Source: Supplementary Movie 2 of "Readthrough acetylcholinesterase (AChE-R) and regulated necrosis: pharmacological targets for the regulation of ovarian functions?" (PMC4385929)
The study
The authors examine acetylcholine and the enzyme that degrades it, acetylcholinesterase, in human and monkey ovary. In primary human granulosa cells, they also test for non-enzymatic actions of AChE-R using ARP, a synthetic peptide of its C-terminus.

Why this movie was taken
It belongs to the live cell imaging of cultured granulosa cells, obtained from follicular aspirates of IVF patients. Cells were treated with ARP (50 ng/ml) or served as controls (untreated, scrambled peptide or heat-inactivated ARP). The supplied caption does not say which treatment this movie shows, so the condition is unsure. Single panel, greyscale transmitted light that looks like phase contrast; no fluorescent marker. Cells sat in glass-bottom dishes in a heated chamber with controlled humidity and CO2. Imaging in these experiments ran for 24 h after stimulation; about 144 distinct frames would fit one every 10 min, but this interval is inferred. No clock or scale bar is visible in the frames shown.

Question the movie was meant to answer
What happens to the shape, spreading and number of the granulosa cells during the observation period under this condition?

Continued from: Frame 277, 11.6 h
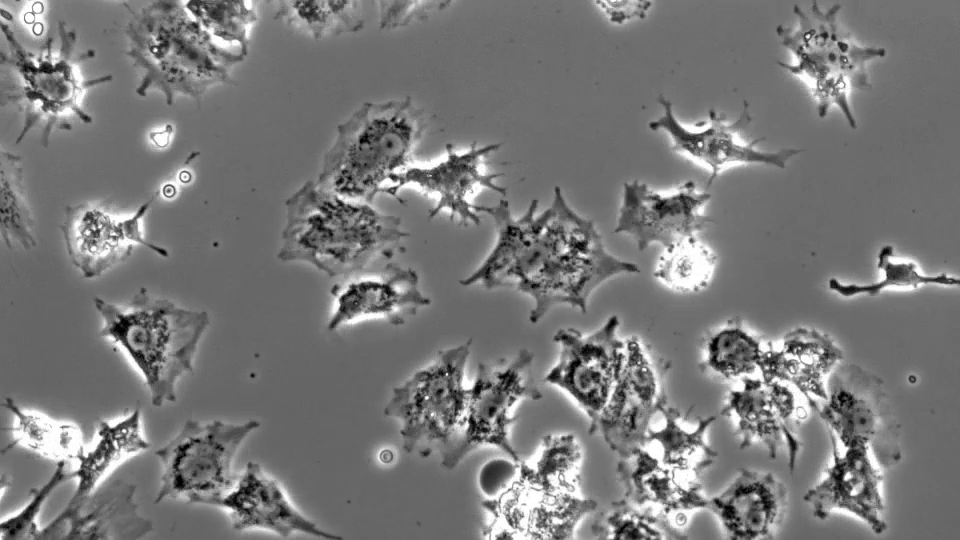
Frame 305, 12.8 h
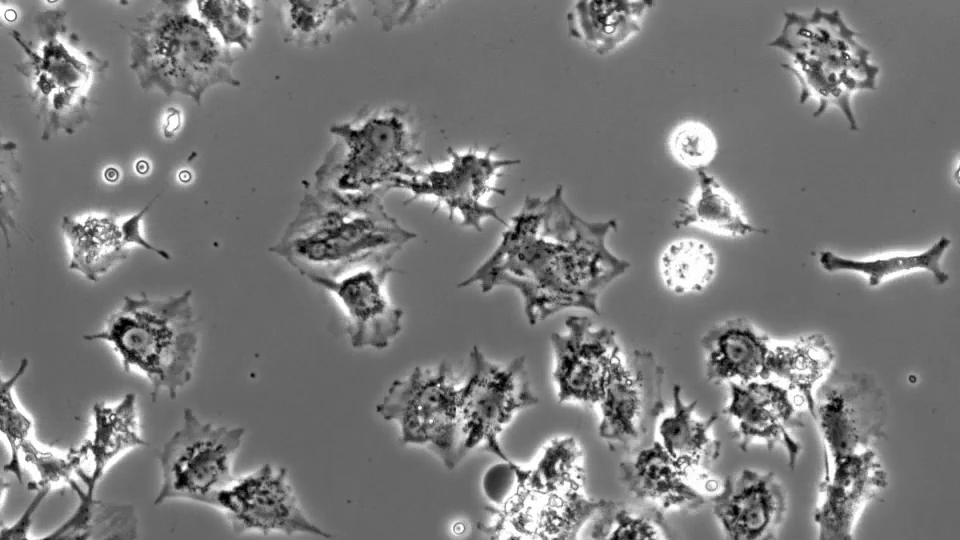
The upper of the two early daughters rounds up abruptly. Its arms shorten and multiply into a star by 12.4–12.5 h, then it is a smooth sphere in the same place at 12.8 h. Mitotic rounding would fit, but it appeared to divide only about 12 h ago, an unusually short cycle for a human cell, so loss of adhesion is at least as plausible. Division, respreading or drift should decide. Its sister first spreads a wide band with a thin lamella over the cluster's former tip cell, peaking around 12.4 h, then contracts to a small triangle touching the sphere. The former tip cell stays round and knobbed.

At the left edge, the two-lobed body flattens by about 12.2 h into branched bodies joined by arms, supporting mitotic exit, although overlap keeps the daughters unclear.

The spiny cell at upper right fills in between its spikes, and the one at upper left partly does too, probably through renewed actin protrusion between existing adhesions. Rounding remains confined to a few cells.

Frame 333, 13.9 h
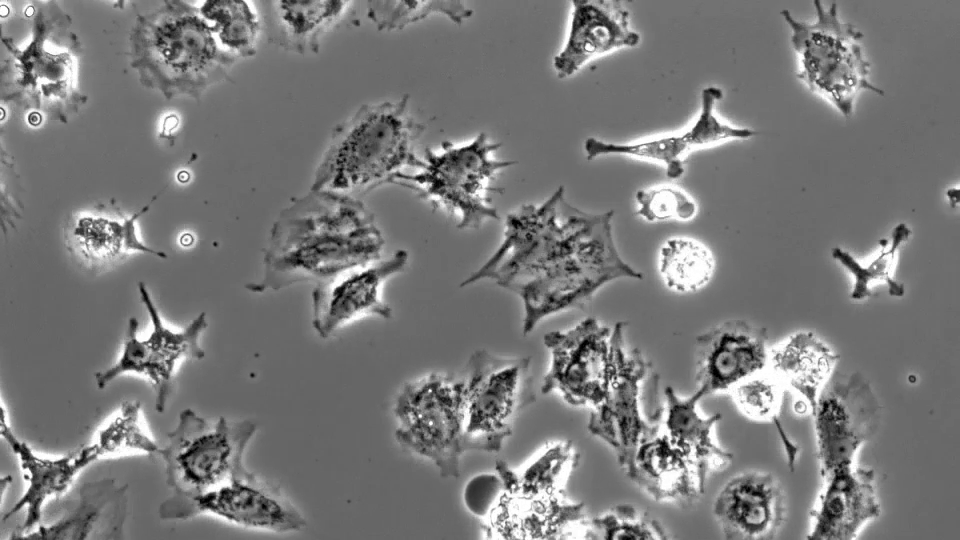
The upper early daughter now looks like it is dividing rather than simply detaching. Its sphere becomes two-lobed at 13.1 h, flattens into two adjoining bodies by 13.3 h, then stretches out on opposing feet, still joined at 13.9 h. This sequence fits cytokinesis and daughter spreading. Its sister rounds by 13.0 h, around a dense centre that could be condensed chromosomes, then becomes oval and regrows short feet from 13.6 h without clearly splitting; a division along the line of sight could hide one daughter. Both cells have stayed in view since the first division, so they are sisters, and near-synchronous rounding fits a shared cell-cycle phase. About 12.6 h from one cleavage to the next is still surprisingly fast for a human cell.

Elsewhere, contraction is rapid. A cell in the right-hand group becomes a bright sphere between 13.7 and 13.9 h, one long foot still anchored; mitosis or adhesion loss could follow. The wedge-shaped cell at left loses its lamella and becomes a star, while the slender spindle at far right shortens and branches. The cluster's former tip cell still neither divides nor spreads, unlike its active neighbours.

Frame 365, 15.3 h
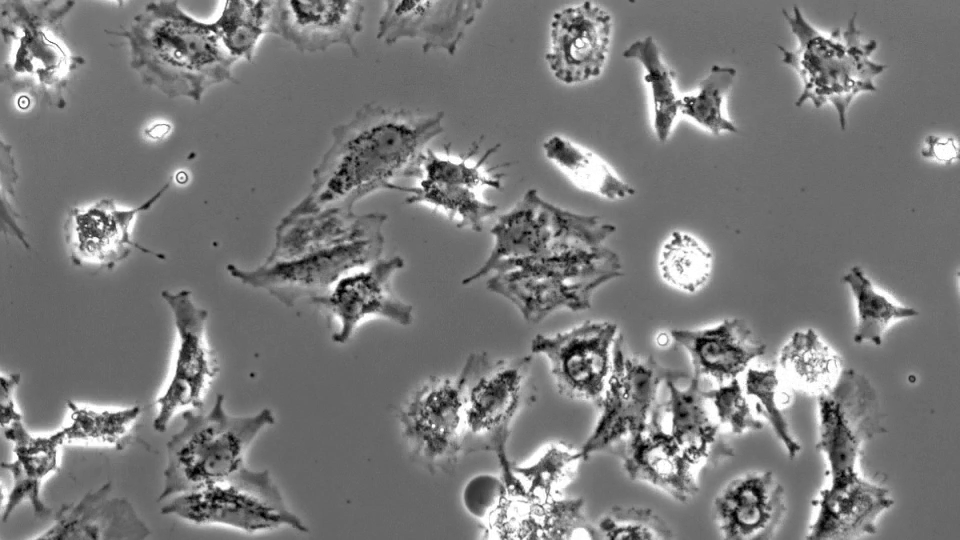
The bright sphere in the right-hand group now looks like a likely mitosis rather than simple adhesion loss. It stays compact until about 14.4 h, broadens by 14.6 h, then resolves into two small, flattening bodies from 14.8 h. One lies along the long foot that stayed anchored throughout, so that old attachment probably guided re-spreading; chromosomes and abscission are not visible.

The upper early daughter's division also gains support: its two bodies become distinct by 14.6 h, swing into a T, and end as separate polarized cells touching at a narrow point. Its sister instead elongates into a thick, bright spindle and crawls away from the former tip cell, apparently undivided, so its rounding need not have been mitotic. The tip cell stays round.

Elsewhere, the granular cell at the top edge contracts into a scalloped oval, while the star-shaped cell at left stretches into a band beside the lower-left pair. The broad sheet beside the tip cell draws in its right corner and develops clearer seams, suggesting several overlapping cells.

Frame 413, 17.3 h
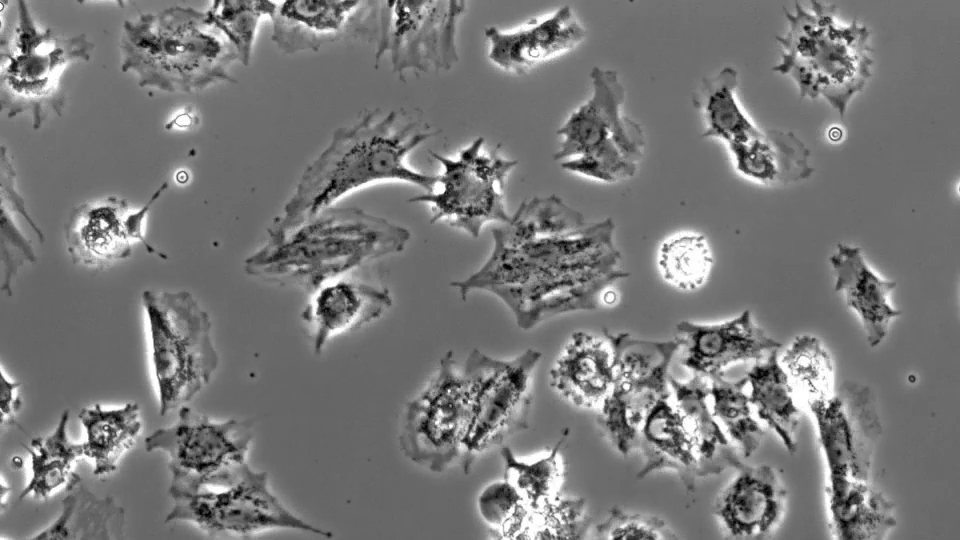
Granulosa cells that had contracted are mostly re-spreading with a direction, one edge protruding while another stays under tension. The bright spindle, sister of the cell that divided again, flattens by 15.6 h, then builds a thin side lamella and becomes a broad polygon by 17.0 h. A dense wedge lies beneath its nucleus-bearing body from about 16.3 h, so my "apparently undivided" may have been premature: a second daughter or a fold both fit.

The other sister's two daughters contract together by 15.9 h, then line up end to end, the lower one pushing out a fan-shaped lamella. They stay in contact, so full independence remains unproven. The scalloped oval at the top edge also elongates after 16.3 h and moves left, making its contraction reversible.

The band-shaped cell at left becomes a half-moon, with one taut edge and a broad opposite lamella. By contrast, a vacuolated cell at the left of the right-hand group contracts into a knobbed disc while its neighbours spread. The former tip cell remains anchored and round. A vacuole-filled granular cell near the left edge also stays compact, though on a thin flat rim, so failure to spread is not unique to the tip cell.

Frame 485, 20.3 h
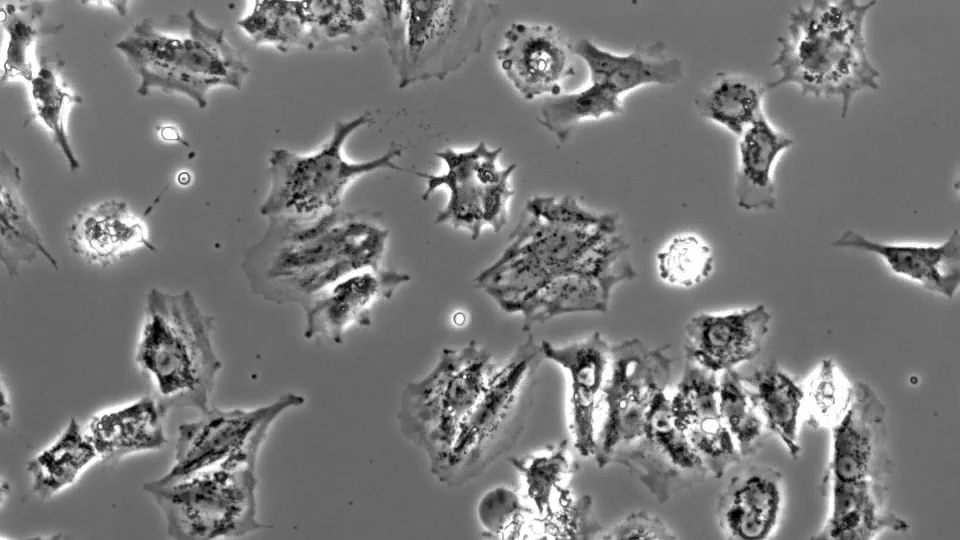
Two more granulosa cells probably divide. The vacuolated cell beside the right-hand group, a knobbed disc at 17.3 h, rounds by 17.8 h, leaving specks on the dish, and at 18.1 h a dark bar crosses it like a metaphase plate. It pinches into two lobes at 18.6 h, then re-spreads by 20.3 h as a narrow column holding two round nuclei, whose daughters have not yet visibly parted. At the upper left edge, a spiny cell rounds by 18.2 h, elongates at 18.6 h and becomes two nucleated bodies on separate feet by 19.0 h.

The uppermost cell of the group left of the broad polygonal cell withdraws its upper lamella, leaving a speckled trail, probably torn-off adhesions and membrane. Its arm to a spiny disc-shaped neighbour thins to a thread as tension outlasts the contact.

The former bright spindle becomes a column, then a branched, polarized cell. From about 18.6 h two nuclei lie on either side of a narrow waist, favouring a second daughter over a fold. The far-right cell elongates behind a long tail and migrates partly out of view. At left, the half-moon cell loses its taut edge and links with neighbours. The former tip cell stays round and attached, and widespread cell loss is still not evident.

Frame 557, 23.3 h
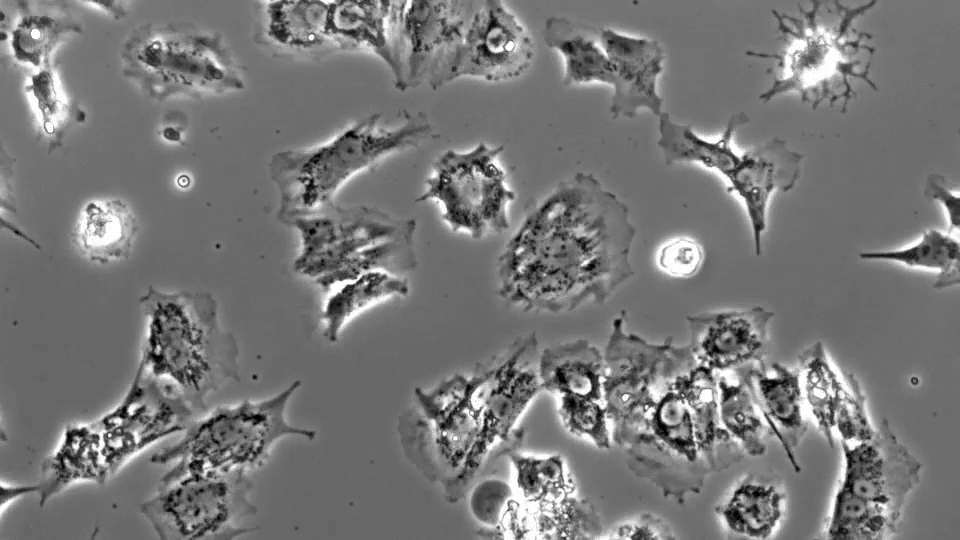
Near the end of the movie, the granulosa population is still attached and motile, while a few cells contract strongly. The spiny cell at upper right contracts mainly after 21.8 h, becoming a bright body on branching arms by 23.3 h, as actomyosin tension probably outpaces release of its adhesions. Conversely, the bright cell in the right-hand group flattens from about 21.3 h, and the uppermost cell of the group left of the broad polygonal cell loses its thread, then fills in between its arms.

The two-nucleus column beside the right-hand group parts into two cells: a bright cleft opens between the nuclei at 21.5 h and separates them by 21.9 h, about three hours after the cell first pinched. Daughters spreading apart late, with or without delayed abscission, would explain this. The former bright spindle likewise shows a border between two bodies by 21.2 h and opens into a V by 22.8 h, supporting division there too. The granular disc beside it spreads leftward into the top-edge group.

The former tip cell changes at last: its knobs fade after 21.3 h, leaving a smaller, smooth, refractile sphere by 22.8 h. Declining cortical activity, perhaps in a dying cell, is plausible, but death remains unproven. Widespread loss is not evident; without the treatment's identity, none of this can be credited to ARP.

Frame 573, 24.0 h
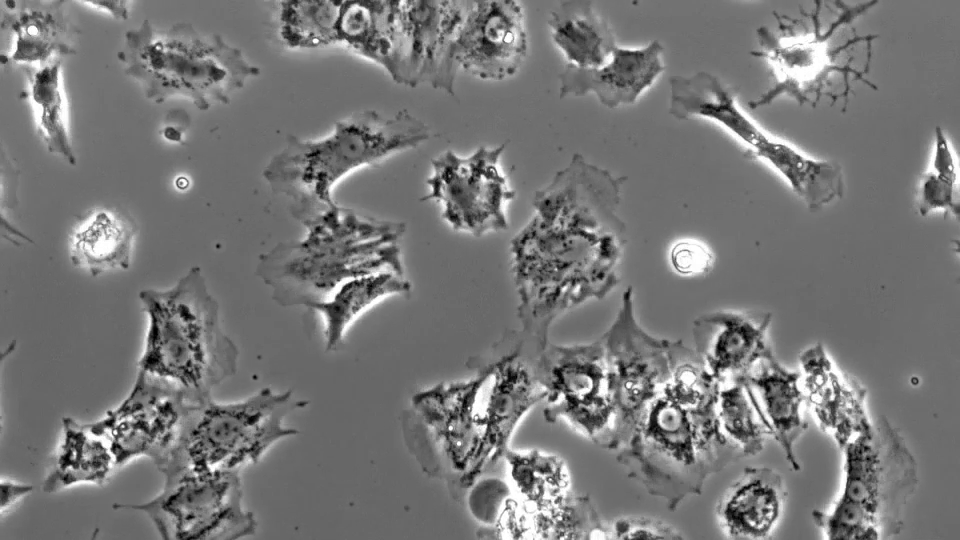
The granulosa cells end the movie still attached and remodelling. Below the spiny cell at upper right, the V-shaped pair, the two daughters of the division at about 13 h, drops its lower tail by 23.5 h, straightens, and lengthens into a dumbbell behind a fan-shaped lamella. Its ends probably pull against each other, so the narrow waist could be a lasting cytokinetic bridge or just a stretched contact. Beside the top-edge group, the two adjoining bodies from the sister cell draw apart to a narrow contact, favouring two cells.

The broad granular cell above the cluster sends a foot down and meets the cluster by 24.0 h, suggesting renewed adhesion. The spiny cell instead stays contracted on thinner, bare arms.

The former tip cell stays round, but a smooth bulge and ring-like inclusions appear from 23.5 h while its bright outline narrows. Blebbing or vacuolation in a failing cell is plausible; death remains unproven. The blister at the cluster's base is still unruptured. Across 24 h, contraction was mostly reversible, several likely divisions occurred, and widespread loss was absent; the unknown treatment prevents attributing this to ARP.

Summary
Granulosa cells hold the dish through adhesions, spread by actin-driven protrusion and contract by actomyosin tension; these mechanisms are inferred from shape. At 0.0 h spreading was uneven, with spiny cells and a tightly corded cluster. Contraction dominated early, but many cells recovered: the granular cell above the cluster withdrew to thin arms by 1.5 h and was a broad polygon by 4.5 h. Others cycled for the rest of the movie, often losing and remaking contacts.

Several cells rounded and then became two bodies: a likely division at 0.3–1.5 h, whose daughters separated at 7.6 h, and others at 7.2–9.0, 10.9–12.2, 12.8–14.6 and 13.9–15.0 h and, in two cells, around 18.1–19.0 h. At 11.4 h two parallel dark bars in the left-edge cell look like separating chromosomes. By 24.0 h many cells were flatter, joined in groups and edged with thin lamellae. Exceptions stand out: the spiny cell contracted strongly after 21.8 h, a vacuole-filled cell near the left edge stayed compact on a thin rim from about 9 h, and the cluster's former tip cell stayed round from 2.3 h and looked vacuolated or blebbed at the end.

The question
The movie answers partly. Shape changes constantly, but contraction is mostly reversible. Cells and their halos cover about 35–41% of the field throughout, while the share of that area that is very bright, a sign of thick, rounded cells, falls from about 12–15% in the first 2 h to 7% at 24.0 h. The population therefore flattens and joins up more than it gains area. The 4.5, 8.7 and 13.9 h frames show spread and contracted cells together.

Number is less certain. Likely divisions add cells and no widespread loss is visible, but a small cell vanished by 0.2 h, others crossed the edges, and overlap prevents an exact count. The paper's Supplementary Movie 1 looks very different: many cells round, clump and balloon within about 6 h, and the covered area falls from about 41% to 20%. Necroptotic granulosa cells balloon, and added ARP enhanced necroptosis in other reports (PMC6629826), so this dish would suit a control. That is a guess: neither treatment is stated, and donor or cell density could differ.

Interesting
1. A smooth, phase-dark sphere appears at the vesicle-packed base of the cluster at about 4.8 h, swells until about 9 h, then persists to 24.0 h. It resembles the many balloons in Supplementary Movie 1, so a membrane balloon on an injured cell is likely, and background death can occur in an otherwise healthy dish. Propidium iodide, a membrane dye and necrostatin-1 would test it.

2. One early daughter divided again about 12.6 h later; its sister rounded at nearly the same time and later looked like two nucleated bodies. The lineage is clear; the sister's division is less certain. Less differentiated cells have been reported in follicular aspirates (PMC3958784), but granule-packed and vacuolated cells also seemed to divide here. A cell-cycle reporter with FSHR, CD45 and steroidogenic markers would show which cells proliferate.

3. The tip cell stayed round and anchored for over 21 h among motile neighbours, then lost its knobs and shrank. The persistence is clear; slow failure is a guess. Calcium, mitochondrial and membrane-integrity dyes could show when it fails, and necroptosis or caspase inhibitors could test how.

